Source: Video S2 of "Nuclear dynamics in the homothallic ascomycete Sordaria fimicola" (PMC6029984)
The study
The authors set up a transformation method for the filamentous fungus Sordaria fimicola, made strains whose nuclei are fluorescent, and filmed live cells to follow the nuclei at different stages of the life cycle.

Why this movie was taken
It is part of the basic description of nuclei in vegetative hyphae. The strain is wild type carrying an added histone H2B-mCherry fusion (transformant WTH2B/4 was the one chosen for imaging), so red marks nuclei. The grey image appears to be transmitted light and shows the hyphal outlines. There is no drug or other treatment. Ascospores were grown on malt extract agar III at 28 °C under constant white light; the text cites this movie when describing hyphae at about 15 h after inoculation, though the caption gives no age. Single panel, live imaging on a Deltavision microscope, two frames per minute for 20 min; the printed clock runs from 00:00:00 to 00:20:00. Scale bar 12 µm.

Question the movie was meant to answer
Where are the nuclei along vegetative hyphae, and how does their distribution change, if at all, over time?

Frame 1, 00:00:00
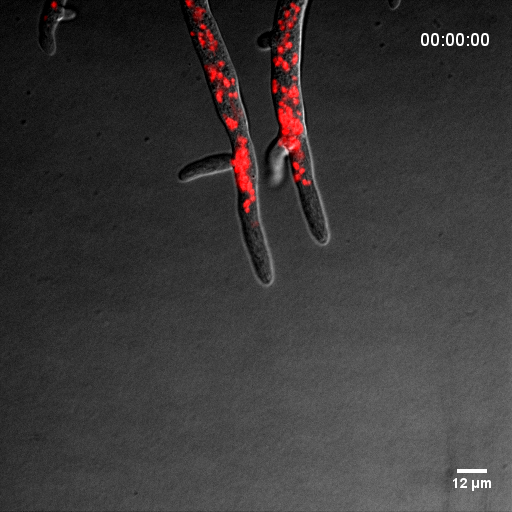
These are vegetative hyphae of *Sordaria fimicola*, tubular cells that extend at their tips. In filamentous fungi generally, vesicles carry wall and membrane material along the cytoskeleton to the apex, while turgor expands the new surface. In related ascomycetes, many nuclei share one cytoplasm, and perforated septa let cytoplasm and often nuclei pass between compartments. Bulk flow and microtubule motors such as dynein both move nuclei there. H2B-mCherry sits in chromatin, so it reports nuclear position but not what moves the nuclei. The movie asks whether nuclei keep a set distribution while the tips advance and new branches have to be supplied.

At the start, both leading hyphae are multinucleate but keep their apices free of nuclei: the foremost clear nuclei lie roughly 25–30 µm behind each tip. Behind this zone the nuclei crowd into a dense group, then become sparser and more scattered further back. In both hyphae the crowd sits at the base of a young side branch. The left hypha's branch, already about 20 µm long, holds no visible nuclei; its neighbour's also shows none, though it is out of focus. The branches have therefore probably grown out on cytoplasm and vesicles alone, with nuclei due to enter later. One frame cannot tell whether nuclei gather at branch points or simply crowd behind the apex.

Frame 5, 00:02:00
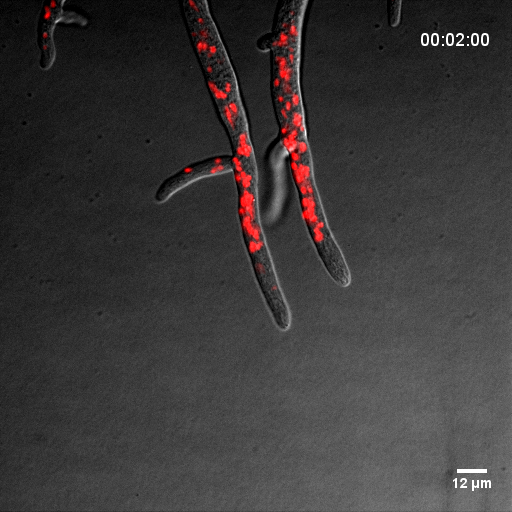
Both hyphae carry their nuclei forward almost as fast as they extend. The tips advance about 18-19 µm in two minutes, roughly 9 µm/min, while the leading edge of the dense nuclear group moves about 16 µm in the left hypha and 22 µm in its neighbour, leaving apical zones of about 33 and 21 µm. The crowds spread past the branch points, so most of these nuclei follow the apex rather than staying anchored at branches. Bulk flow probably contributes, though motors could too. Faint, out-of-focus H2B-mCherry spots about 16 µm behind the left tip suggest that its apical zone is sparse rather than strictly empty.

The left branch has now been colonised from the parent hypha: one nucleus is inside by 1:00, hardly advances by 1:30, and at least three are present by 2:00, the foremost about 9 µm further in. This staggered entry suggests that transport is not uniform flow alone. The branch kept growing throughout, supporting the view that outgrowth precedes nuclear supply.

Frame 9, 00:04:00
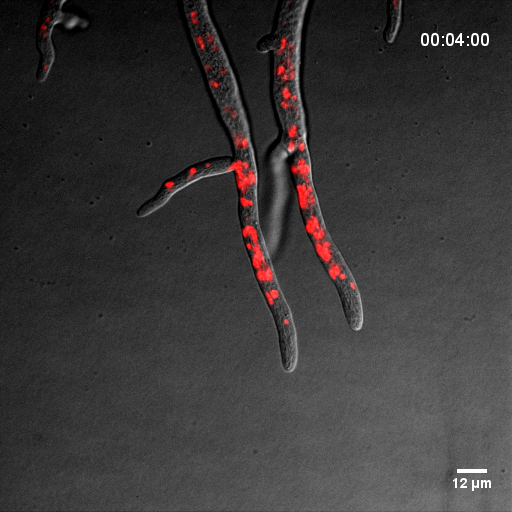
The nuclei keep streaming tipward, but at unequal speeds, so the crowd is stretching into clumps with gaps. The left apex grows about 16 µm, and the front of its main crowd moves about 20 µm. The middle of the crowd advances about 13 µm, and nuclei at the branch point and further back only about 10 µm. Bulk flow slowing in the wider, older hypha could produce this gradient; different motor activity could too. The faint spot seen earlier behind the left tip is now a sharp nucleus about 20 µm from the apex, and a pioneer nucleus also leads the neighbour's crowd, so the apical zone is maintained but not strictly empty.

In the left branch, about four nuclei travel together. The foremost keeps pace with the tip, both advancing about 10 µm, and stays roughly 16-17 µm behind it. The branch thus already holds a similar nucleus-free apex. Nuclei at its mouth now bulge inward, probably the next to enter. The neighbour's defocused branch lengthens too, still without visible nuclei.

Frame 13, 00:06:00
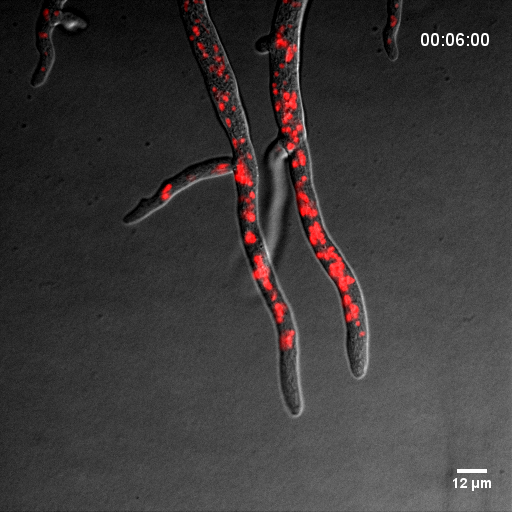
Each nucleus or clump now moves at its own pace, which uniform bulk flow alone does not explain. In the left hypha, the pioneer nucleus advances only about 10 µm while the apex grows 17 µm, and the clump behind it covers about 18 µm and catches up. The nucleus-free apex lengthens to about 27 µm. The neighbour's pioneer keeps pace with its tip, staying 17-18 µm behind. Nuclei probably differ in cytoskeletal attachment or in where they sit within the flow. More nuclei fill the older parts behind, especially in the neighbour, probably by supply from upstream, though focus may exaggerate this.

In the left branch, the lead nucleus stalls after about 3 µm and followers bunch up beside it. Another nucleus enters, stretched along the branch near its mouth, as expected. The tip grows only about 6 µm and nearly pauses by 6:00, when a small bulge appears behind it, possibly a new branch initial. If so, it forms ahead of the nearest visible nuclei.

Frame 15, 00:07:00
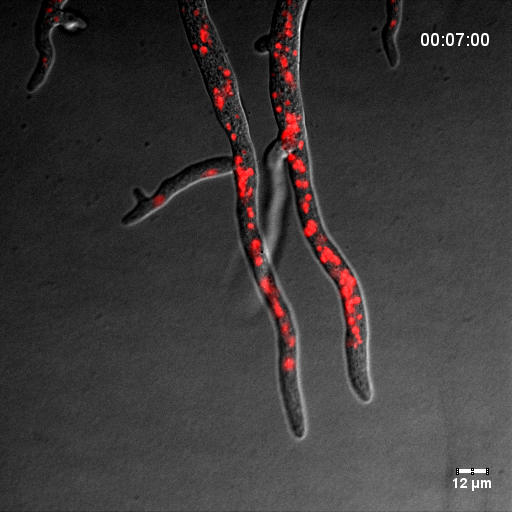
The left side branch is itself branching: the bulge seen at 6:00 has grown into a peg about 5 µm long, confirming a new branch initial. The parent branch's tip gained only about 1 µm, so wall-building vesicles have probably been redirected from the old apex to the new one. The lead nuclei advance about 4 µm and still lie behind the peg, which has no visible nuclei. The nucleus near the branch mouth moves about 5 µm further in.

Both leading tips extend 9-10 µm. The left hypha's foremost nuclei keep pace, holding a nucleus-free apex of about 27 µm. The neighbour's pioneer advances for half a minute, then stalls, so the crowd catches up and the apex lengthens to about 22 µm, again showing independent movement.

Behind the neighbour's branch junction, nuclei are packing together as the rear of their group advances while its front stays put. Something there may slow them, such as the narrowing or the pull of the branch.

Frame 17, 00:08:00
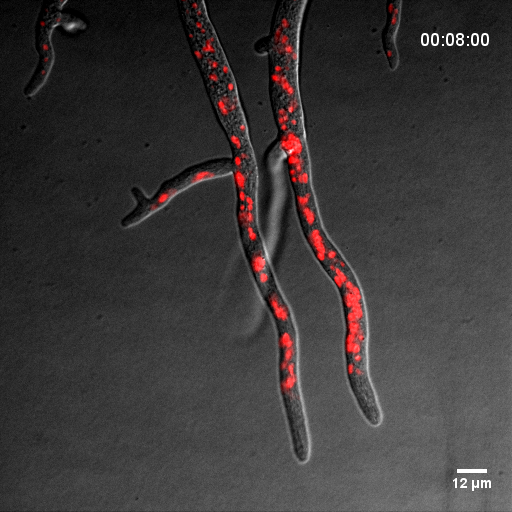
Growth differs sharply between apices. The leading tips each extend about 9-10 µm, and the neighbour's out-of-focus branch also lengthens, still without visible nuclei. The left side branch, despite its nuclei, has nearly stopped at both apices: its old tip gains under 1 µm, and its new peg adds only about 1 µm, nearly all by 7:30, then stays still. This weakens my 7:00 idea that vesicles were simply redirected to the peg; the branch's overall supply of vesicles or pressure has probably dropped.

Transport within that branch continues: the nucleus nearer its mouth moves in about 4 µm. The lead group stretches out, its brightest part shifting back 1-2 µm while a fainter part lies ahead, so motors or tethers may be pulling on the nuclei.

In both main hyphae the foremost nuclei keep pace, leaving apices of about 28 and 22 µm nucleus-free. The left hypha's junction clump loosens into a tipward string after 7:30, whereas the neighbour's compacts as it creeps up to its junction. Clumping is therefore transient, and branch points may slow nuclei without anchoring them.

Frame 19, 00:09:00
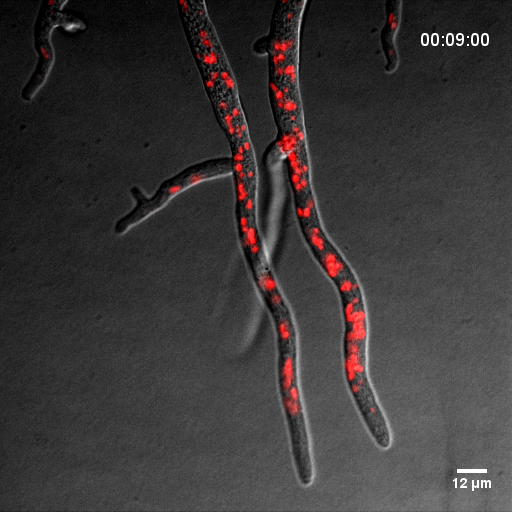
Nuclei are now moving both ahead of and against growth, so they are not simply carried along by the advancing cytoplasm. In the neighbour, a pioneer breaks from the crowd and covers about 10 µm between 8:30 and 9:00 while the tip grows about 5 µm, cutting the nucleus-free apex to about 16 µm. The left hypha's foremost nuclei match their tip's 9 µm advance, keeping theirs near 29 µm.

In the left side branch, the old tip resumes growth at once, gaining about 4 µm at a steady pace, while the peg stays still. The pause was therefore temporary, and vesicle supply probably favours the old apex again. Meanwhile the brightest nucleus retreats about 4-5 µm after 8:30, assuming I am following the same one, and a small nucleus ahead of it fades, probably out of focus. Its retreat while the tip advances means growth-driven flow alone cannot explain it. Dynein pulling on microtubules could cause it, though local backflow remains possible.

The neighbour's junction clump partly slips tipward by 8:30, and nuclei from behind seem to replace it. Such turnover supports slowing rather than anchoring there.

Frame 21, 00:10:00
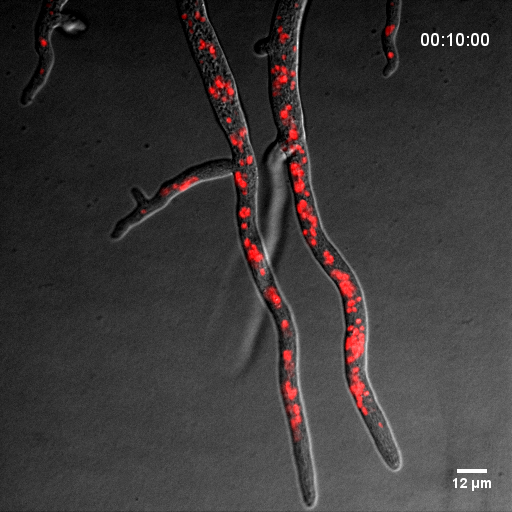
Clumps are forming and dissolving as nuclei travel at different speeds. In the neighbour, the junction clump has drained tipward into a long string, confirming that these nuclei are not anchored there. In the left hypha, scattered nuclei gather well behind the branch, apparently as faster ones catch slower ones. Clumping therefore needs no branch point, which weakens my idea that junctions specifically slow nuclei.

The leading tips extend 9-10 µm. The left hypha's front nuclei keep pace, about 27 µm behind. The neighbour's pioneer slows, advancing about 7 µm, and its crowd closes in, so its sprint was temporary.

In the left branch, the two brightest nuclei converge as the tip gains about 3 µm. A small nucleus now appears beside the static peg's base, having moved there or come into focus. In the slow hypha at the right edge, which gains only 2-3 µm, a nucleus lies about 8 µm behind the tip. The nucleus-free apex may thus scale with growth rate, perhaps because faster tips need longer zones of vesicle supply.

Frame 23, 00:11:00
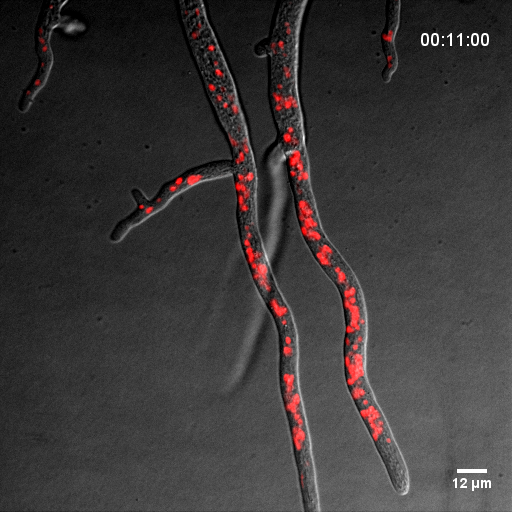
Nuclei in slow or paused apices are moving independently of tip growth. In the hypha at the left edge, the foremost nucleus closes from about 14 to 7 µm behind a tip that gains only 2 µm, fitting the idea that slow tips keep short nucleus-free zones. The left side branch complicates it: its tip gains barely 1 µm, yet its foremost nuclei remain about 16 µm behind. Two now sit at the peg's base, poised to enter, but the peg stays still, so nearby nuclei alone do not restart growth. Meanwhile the large nucleus retreats about 4 µm as others lie ahead, undoing the earlier convergence; opposing motors are likelier than flow alone.

The left hypha's faint pioneer pulls ahead of its crowd, but its tip has left the field. Its rear cluster disperses, again showing that clumping is transient. The neighbour's tip extends 10 µm and its pioneer only 7, widening the nucleus-free apex to about 21 µm while the crowd closes in.

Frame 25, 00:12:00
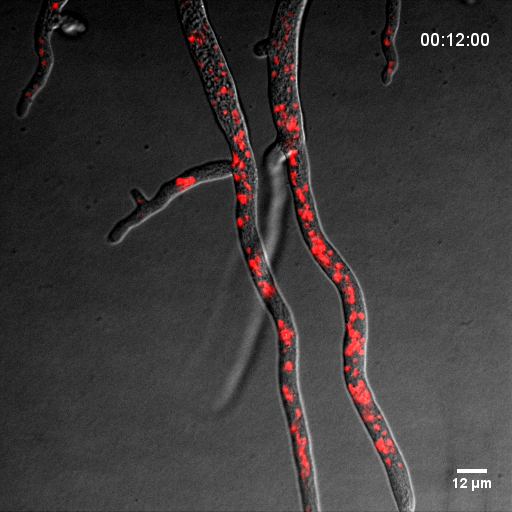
The new peg on the left side branch now holds its first nucleus. One of the two nuclei at its base lies inside by 12:00, although the peg has not lengthened visibly; the other has faded, probably out of focus. The peg grew out mainly at 6:00–7:00 and filled later, so outgrowth precedes nuclear supply here too. Because entry needs no visible growth, motor pulling is more likely than growth-driven flow, though local flow remains possible. The large nucleus reverses again, moving about 4 µm tipward, mostly after 11:30, and packs together with smaller ones, while the old tip gains about 1 µm.

In the main hyphae, nuclei keep streaming. The left hypha's pioneer and crowd front both advance about 12 µm, but a clump further back covers only about 7 µm, so a gap opens. The neighbour's pioneer covers about 11 µm, faster after 11:30, as its tip reaches the field edge. At the right edge, the slow hypha's foremost nucleus closes to about 6 µm behind the tip, again fitting shorter nucleus-free apices in slow tips.

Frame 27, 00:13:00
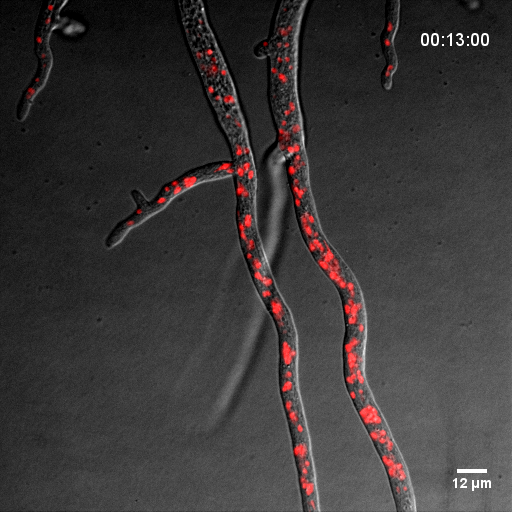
The left side branch is redistributing its nuclei and taking in more. Its packed group opens into a string whose front moves about 8-9 µm tipward while the rear stays put, so these nuclei are not carried as one unit. Another enters from the parent by 12:30 and has barely advanced by 13:00. The foremost nucleus cuts the nucleus-free apex to about 12 µm, although the tip gains only about 1 µm.

The peg's nucleus is still inside at 12:30, but the peg looks empty at 13:00, with a nucleus just outside its base, so entry was probably a brief visit rather than settled colonisation, although the nucleus could have left focus. The neighbour's stubby upstream branch, by contrast, has gained a nucleus with little visible growth, again favouring supply after outgrowth.

In the main hyphae beyond the branch points, clumps move more coherently: about 8 µm in the left hypha and about 10 µm all along the neighbour. These match the rates at which the two tips had been extending, as expected if growth-driven bulk flow carries most nuclei, with motors adding local variation. In the left-edge hypha, the gap widens to about 12 µm, so slow growth does not fix a short nucleus-free apex.

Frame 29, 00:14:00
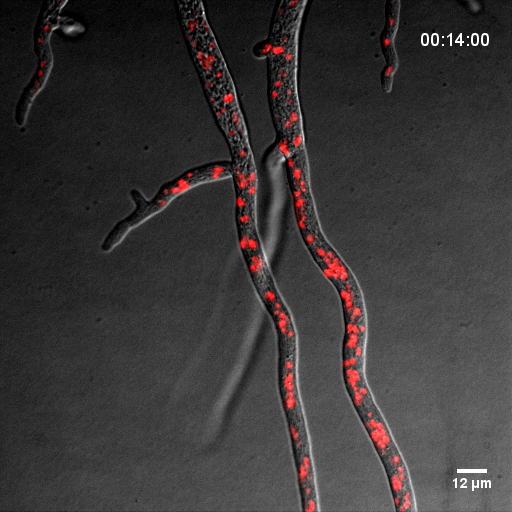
Nuclei in each hypha move at a pace that roughly follows its growth. In the slow right-edge hypha, where the tip gains only about 1-2 µm, the two foremost nuclei hardly move. In the fast hyphae, whose tips are out of the field, clumps travel about 7-11 µm, which fits growth-driven bulk flow. Local differences remain: a clump in the left hypha covers about 10 µm, catches nuclei that moved about 7 µm, and merges with them into a string. The neighbour's mid-stream string packs into a tight clump.

The neighbour's stubby branch keeps its nucleus, and others now lie across its mouth, probably being drawn in, though it has hardly grown. By contrast, the left branch's peg stays empty and static.

In the left branch, the main group and the newest entrant each advance about 3-4 µm while the tip gains about 2 µm. The leading small nuclei vanished by 13:30, more likely out of focus than retreating, so its apparently 30 µm nucleus-free apex is unreliable.

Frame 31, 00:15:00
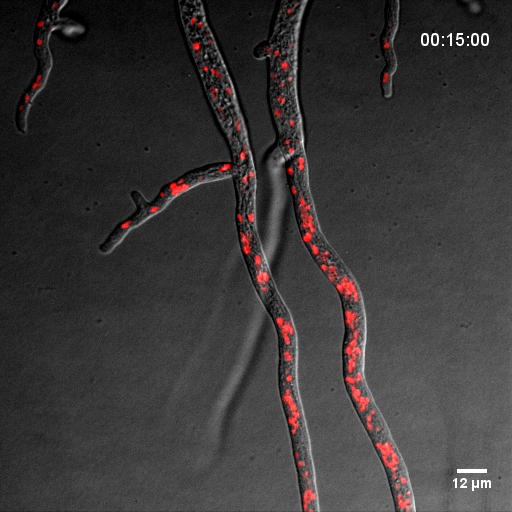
The left side branch is spreading its nuclei in opposite directions, which whole-branch flow cannot easily explain. A nucleus reappears by 14:30 beyond the peg and then holds about 13 µm behind the old tip, supporting the view that the 14:00 gap was a focus loss. Another advances about 4 µm to the peg's base, the main group moves little, and the nucleus near the mouth shifts about 4 µm back toward the parent, if it is the same one. The tip gains under 1 µm and the peg stays empty, so local motors probably contribute.

The nuclei at the neighbour's stubby branch have largely left its mouth, so my 14:00 expectation that they were being drawn in was wrong; the parent's stream probably carried them past.

In the fast hyphae, clumps still stream tipward, by roughly 8-10 µm in the neighbour and 6-10 µm in the left hypha, consistent with bulk flow, while the left hypha's mid-stream string compacts at its rear. In the left-edge hypha, the foremost nuclei outpace a tip gaining 3 µm, shortening the nucleus-free apex to about 10 µm.

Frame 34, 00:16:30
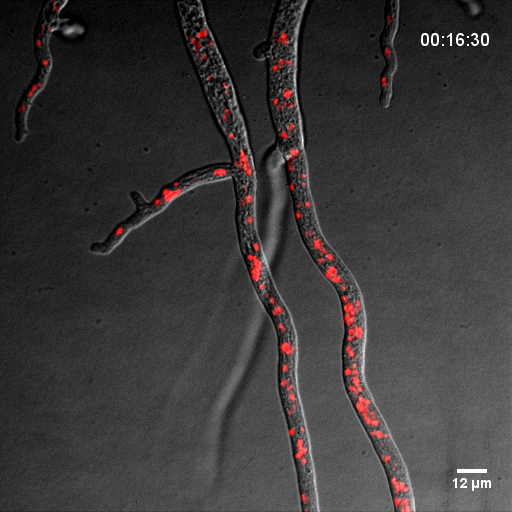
The slow apices are growing again, and their nuclei follow unevenly. The left side branch's old tip gains about 4 µm in 1.5 min and bends to one side, probably because the tip's vesicle-supply centre, the Spitzenkörper in related fungi, has shifted. Its foremost nucleus advances about 3-4 µm, the main group 4-5 µm and the mouth nucleus 2-3 µm, so the opposed movements of 15:00 give way to net tipward transport. The peg stays empty. In the right-edge hypha, the tip gains about 4 µm but its lead nucleus only 2, lengthening the nucleus-free apex to about 9-10 µm; the left-edge hypha's also lengthens, to about 13 µm.

In the fast hyphae, nuclei still stream tipward, fairly steadily at about 10 µm/min in the neighbour but at a more variable 6-11 µm/min in the left hypha. Bulk flow probably carries most of them, with something slowing individual clumps locally. The neighbour's string moves on, leaving a sparse stretch ahead of its junction, while nuclei from upstream gather at the left junction: supply arrives in pulses. The stubby branch's nucleus is no longer visible, so it may have left or gone out of focus.

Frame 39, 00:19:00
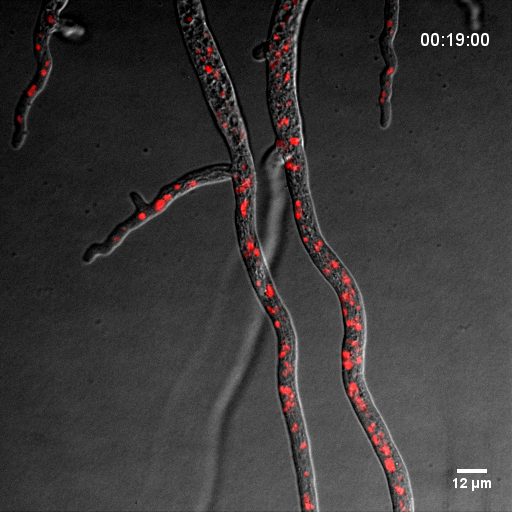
Both main hyphae begin to lay down probable septa while nuclei keep flowing. By 19:00 a thin line crosses the neighbour about 15 µm tipward of its junction, and short ingrowths reach in from both side walls of the left hypha, about 40 µm behind its branch, with nuclei in and beside the gap between them. In *Neurospora*, septa likewise grow inward and keep a central pore that nuclei pass through (PMC4011870).

Traffic remains tipward, but individual clumps can stall within it. In the left hypha, a mid-stream clump stops between 17:00 and 18:00 beside a stationary, textured patch, while the clump ahead keeps moving at about 8 µm/min. By 19:00 it has moved on and partly broken up. The patch may be a group of vacuoles, though the neighbour's defocused branch passes beneath there and may alter its look. Obstruction, or brief tethering, would explain clumping away from branch points. The neighbour's large mid-stream clump disperses as it travels.

Inside the left branch, the mouth nucleus advances about 12 µm and the main group about 6 µm, leaving the base empty with no clear new entry from the parent. The tip gains about 6 µm, turning back toward its earlier course and outpacing its now faint lead nucleus; the peg stays empty. The right-edge tip extends about 8 µm and its lead nucleus about 7 µm, so faster growth restores close coupling there.

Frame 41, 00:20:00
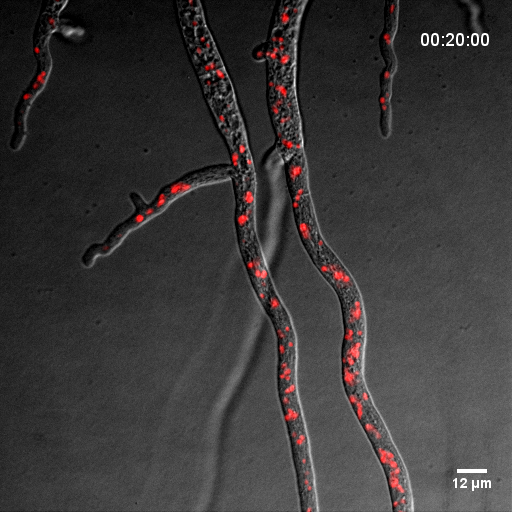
Both main hyphae appear to be partitioning their cytoplasm without stopping nuclear traffic. The neighbour's probable septum, about 15 µm tipward of the junction, is now a sharp line; by 20:00 a short file of nuclei straddles it, having crossed from behind. In the left hypha, well behind the branch, the two wall ingrowths have strengthened into an interrupted cross-line. A cluster of nuclei fills its central gap at 19:30, and by 20:00 nuclei lie on both sides. Both septa are therefore either incomplete or perforated, as in related fungi, where a central pore remains.

The stubby upstream branch again holds a nucleus, with others across its mouth, yet has barely grown. Its occupancy is therefore intermittent, and entry does not require outgrowth.

In the left hypha, a clump advances to where the textured patch lay. No cross-wall is evident there, so vacuoles remain likelier than a septum. Clumps further tipward still cover about 8 µm.

In the left side branch, the faint lead nucleus gains about 6 µm while the tip gains under 2, and nuclei further back regroup.

Over 20 minutes, nuclear distribution stays dynamic: net flow is tipward, apices remain sparse, and clumps form and dissolve, consistent with bulk flow plus local motors or tethers.

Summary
*Sordaria* hyphae share many nuclei in one streaming cytoplasm that follows the growing tips. At 0:00 nuclei crowd behind sparse apices, near young branches. The two leading tips extend about 9-10 µm/min until they leave the field (about 10:30 and 12:00), and nuclei keep moving tipward behind them at similar mean rates, about 8 and 10 µm/min, consistent with bulk flow. In *Neurospora*, nuclei near the apex also move at 8-9 µm/min, mainly by bulk flow (PMC8509652). Clumps stretch, merge, stall and disperse, so local motors or tethers probably modify that flow.

The left side branch grows out without visible nuclei, receives its first by 1:00 and more later. Its peg forms mainly at 6:00-7:00, then stops; a nucleus enters by 12:00 but is gone by 13:00. Within this slow branch some nuclei move backward (about 9:00, 11:00 and 15:00), while its old tip grows in bouts.

By 20:00 nuclei are more spread out than at the start, the older cytoplasm looks coarser, and a probable septum has formed in each main hypha, with nuclei on both sides.

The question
The movie partly answers it. Nuclei occupy most of each hypha but are sparse or absent near the apex: the foremost lie about 27 and 22 µm behind the leading tips at 7:00, and about 21 µm behind the neighbour's at 11:00. Slow tips have shorter, variable gaps. Behind the apex there is no fixed spacing. The dense subapical crowds of 0:00 become clumps and strings by 7:00-11:00, which keep rearranging at 14:00 and 20:00, while the apical gap persists in the tips still visible. The fast tips leave the field, single focus hides some nuclei, and crowded nuclei cannot be counted. Flow and motors cannot be separated here.

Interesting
1. The side branch's peg stops growing by about 7:30 and stays short to 20:00, despite nuclei at its base. Polarity may have been lost to the old tip. The arrest is clear; its cause is a guess. Imaging a Spitzenkörper or exocyst marker would test it.

2. Nuclei in the slow side branch reverse while neighbours hold or advance, suggesting motor pulling. I am moderately sure, since identities and focus are uncertain. Photoconvertible H2B with a cytoplasmic flow tracer, microtubule depolymerisation or dynein mutants would separate motors from flow.

3. The cytoplasm behind the junctions turns from fine to coarse and compartmented between 0:00 and 20:00: its texture contrast about doubles while nuclei there thin out to roughly a third or less of their starting area. Septa then appear in both main hyphae within about a minute of each other (18:30-20:00). Expanding vacuoles may help push cytoplasm forward. The coarsening is clear, though focus may contribute; its role is speculative. A vacuole dye with volume measurements, plus a wall stain to confirm the septa, would show whether vacuolation precedes partitioning.

